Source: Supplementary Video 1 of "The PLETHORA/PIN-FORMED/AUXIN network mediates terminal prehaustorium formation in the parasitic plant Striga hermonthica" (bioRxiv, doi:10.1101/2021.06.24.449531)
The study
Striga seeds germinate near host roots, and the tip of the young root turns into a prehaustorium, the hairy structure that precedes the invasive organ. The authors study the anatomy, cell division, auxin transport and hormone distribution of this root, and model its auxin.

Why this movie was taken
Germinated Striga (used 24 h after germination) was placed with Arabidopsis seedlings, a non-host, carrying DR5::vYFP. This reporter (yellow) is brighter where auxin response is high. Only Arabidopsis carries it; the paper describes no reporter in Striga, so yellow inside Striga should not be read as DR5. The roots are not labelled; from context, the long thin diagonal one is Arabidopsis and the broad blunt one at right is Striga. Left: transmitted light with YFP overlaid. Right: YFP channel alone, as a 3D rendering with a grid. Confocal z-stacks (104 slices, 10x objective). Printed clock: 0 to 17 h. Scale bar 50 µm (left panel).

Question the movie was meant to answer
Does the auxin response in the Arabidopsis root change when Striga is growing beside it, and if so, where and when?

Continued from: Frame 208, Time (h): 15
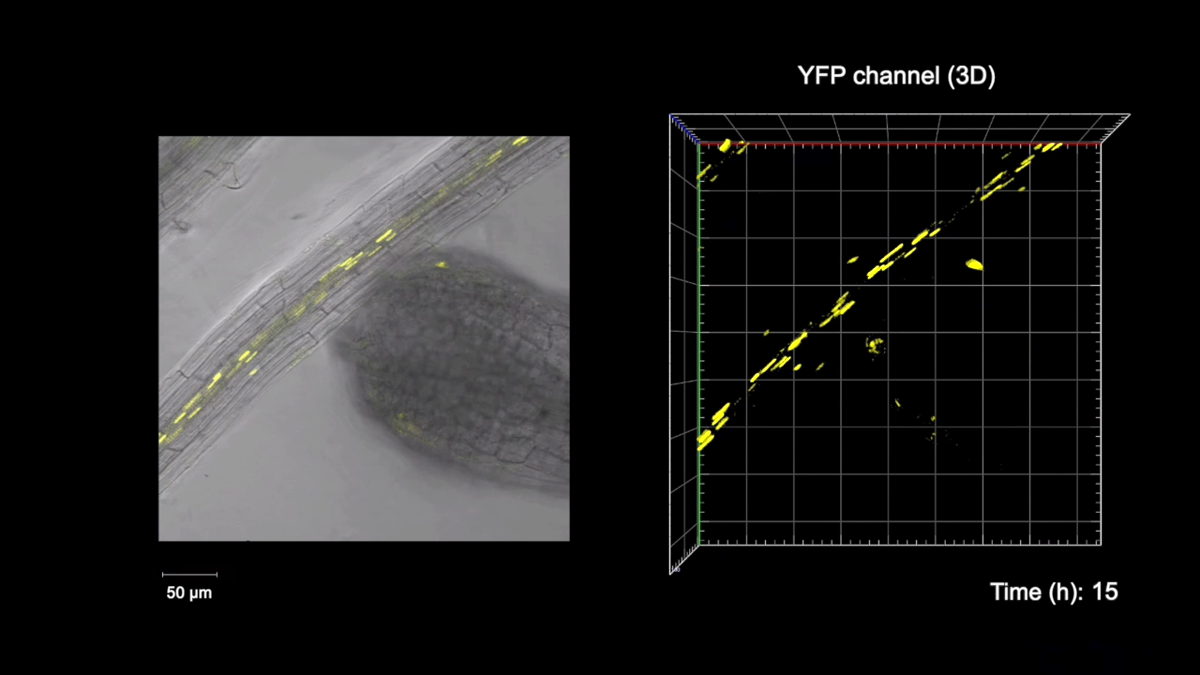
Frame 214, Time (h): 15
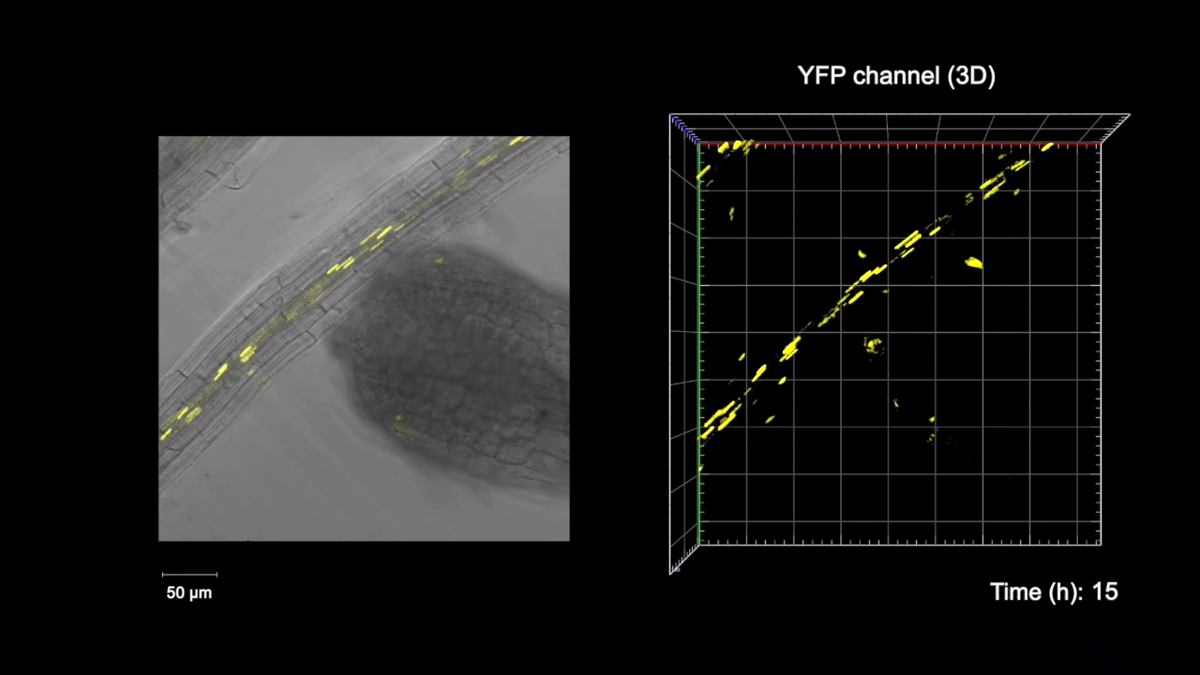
Arabidopsis keeps its basal auxin response in the stele, and its DR5-positive bodies go on shuttling without a net gain. In the YFP rendering, slender bodies refill the stretch near Striga's tip that had just opened up. Past the tip, sets tighten while neighbouring stretches thin, which still fits nuclei moving within separate cells.

Outside the stele, a spot on the side away from Striga travels about 30 µm along the root. The weak Striga-facing spot I noted near the tip moves slightly, then disappears, while faint spots appear elsewhere on that flank. One lies well over 100 µm from the tip; another, still weak, lies directly beside Striga's shoulder. In the overlay, a grainy patch in the facing outer layers likewise shifts along the root. These are probably mobile nuclei in a few outer cells with weak ARF-driven output, so "silent" was too strong for those layers. The spots are scattered over both flanks, and those far from the parasite are at least as strong as the one beside it.

The corner root gains patches again, far from Striga. Striga's apex and flank patches persist, with no clear advance over this short interval and no distinct haustorial hairs.

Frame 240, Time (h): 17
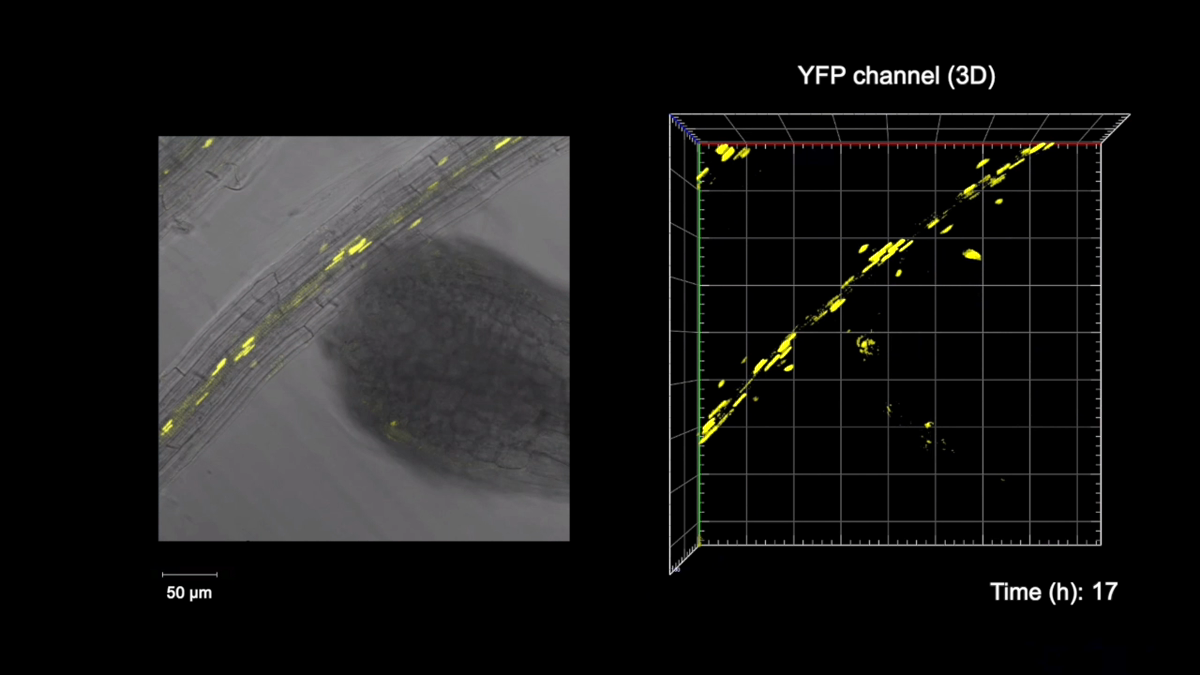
By 17 h Arabidopsis shows a somewhat broader auxin response, in the stele and in cells flanking it on both sides, with no part of the increase confined to Striga. Since 15 h the YFP-positive area of the stele has grown by roughly 10–15%, opposite the parasite and elsewhere alike.

The strongest local feature is beside the parasite's upper shoulder, where two DR5-positive sets merge into a thick bundle by about 16 h that then persists, loosening slightly. Both views place it there. Because the stretch next to it thins out, gathering nuclei explain most of it, though some added ARF-driven output is likely.

Outside the stele, eight or nine spots now stand out, more than at any earlier time since 3 h. One on the facing flank beside the bundle becomes clearer and stays within about 15 µm; another lies directly across the root, and the rest are scattered up to more than 100 µm from the parasite. Probably pericycle or endodermal cells are activating DR5 along the segment, not specifically toward Striga.

Striga's tip moves outward by 7–8 µm, faster than the roughly 3 µm/h of earlier hours. The adjacent Arabidopsis stele shifts away by about 6 µm and the segment's ends by 3–5 µm, which again hints at pressing by Striga, or settling. No distinct haustorial hairs appear.

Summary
Arabidopsis reports its auxin response through DR5: auxin removes Aux/IAA repressors, freeing ARFs to drive YFP. From 0 h this response forms an interrupted axial file, probably in the stele, and it persists to 17 h. The 2 h dip ends within one stack, about a quarter of an hour, along the whole root, so it was a sampling effect. Detection then falls by about 40% to 5 h, and from 7 h rises gradually, reaching nearly double by 17 h. A DR5-positive group on the Striga-facing flank appears at 5 h and fades by about 11.5 h. From 14 h several flanking spots appear on both sides. Bodies shift along the file, probably nuclei moving inside elongated cells; clusters form and disperse beside Striga, and a thick bundle persists there from 16 h.

Striga's tip swells steadily. Between 8 and 17 h its apex advances about 30 µm, its upper flank moves out about 33 µm and its lower flank about 20 µm, while its rear is displaced much less. The adjacent Arabidopsis stele bows away by about 23 µm. Host-derived inducers cause such cell expansion, with haustorial hairs, within hours to days [PMC6726735]. Blurred rounded outlines on the upper flank are candidate hairs, but none is clear.

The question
The movie answers this partly. Auxin response becomes more detectable, but not specifically where Striga lies: from 7 to 17 h the YFP-positive stele area grows about 1.8-fold both opposite the parasite and elsewhere, and the flanking spots lie on both sides and far away. The best local candidate is the bundle beside Striga's upper shoulder at 16–17 h, mostly explained by bodies gathering from the next stretch. A constant reporter-free patch on Striga argues against a simple display change, yet Striga's apex signal also strengthens and the corner root shows no steady rise after 7 h. A general response, changing depth or better optical access therefore all remain possible. In another movie of this study, DR5 signal beside Striga vanished within hours and was strong again when imaging resumed, so detection can change greatly. With one sample and no Striga-free control, a modest local effect cannot be excluded.

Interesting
1. Striga's tip swells beside a non-host, and Arabidopsis bows away. Non-host signals may suffice for radial expansion, which may push the root. I am confident of swelling and moderately confident of pushing, since another movie of this study also shows a root curving round a Striga tip; growth or settling of Arabidopsis could contribute. Measure tip volume with Striga alone, beside Arabidopsis and with a haustorium inducer, and replace Striga with an inert bead.

2. The late bundle and some flanking spots lie near the bow. In other work, bending Arabidopsis roots promotes auxin-linked lateral-root initiation, whose first visible sign is nuclear migration in neighbouring pericycle cells [PMC8227676]. Deformation rather than a parasite signal could therefore matter, but similar spots far from the bow make confidence low. Bend roots equally without Striga, quantify a ratiometric auxin sensor, and look for pericycle divisions.

3. DR5-positive bodies slide 30–40 µm between stacks, some back and forth. They are probably travelling nuclei, which actin and myosin XI-i help to move in Arabidopsis root hairs [PMC3982112]. I am moderately confident, as cells switching on in turn could mimic this. Image every few minutes with nuclear and membrane markers, then disrupt actin or use myosin XI-i mutants.

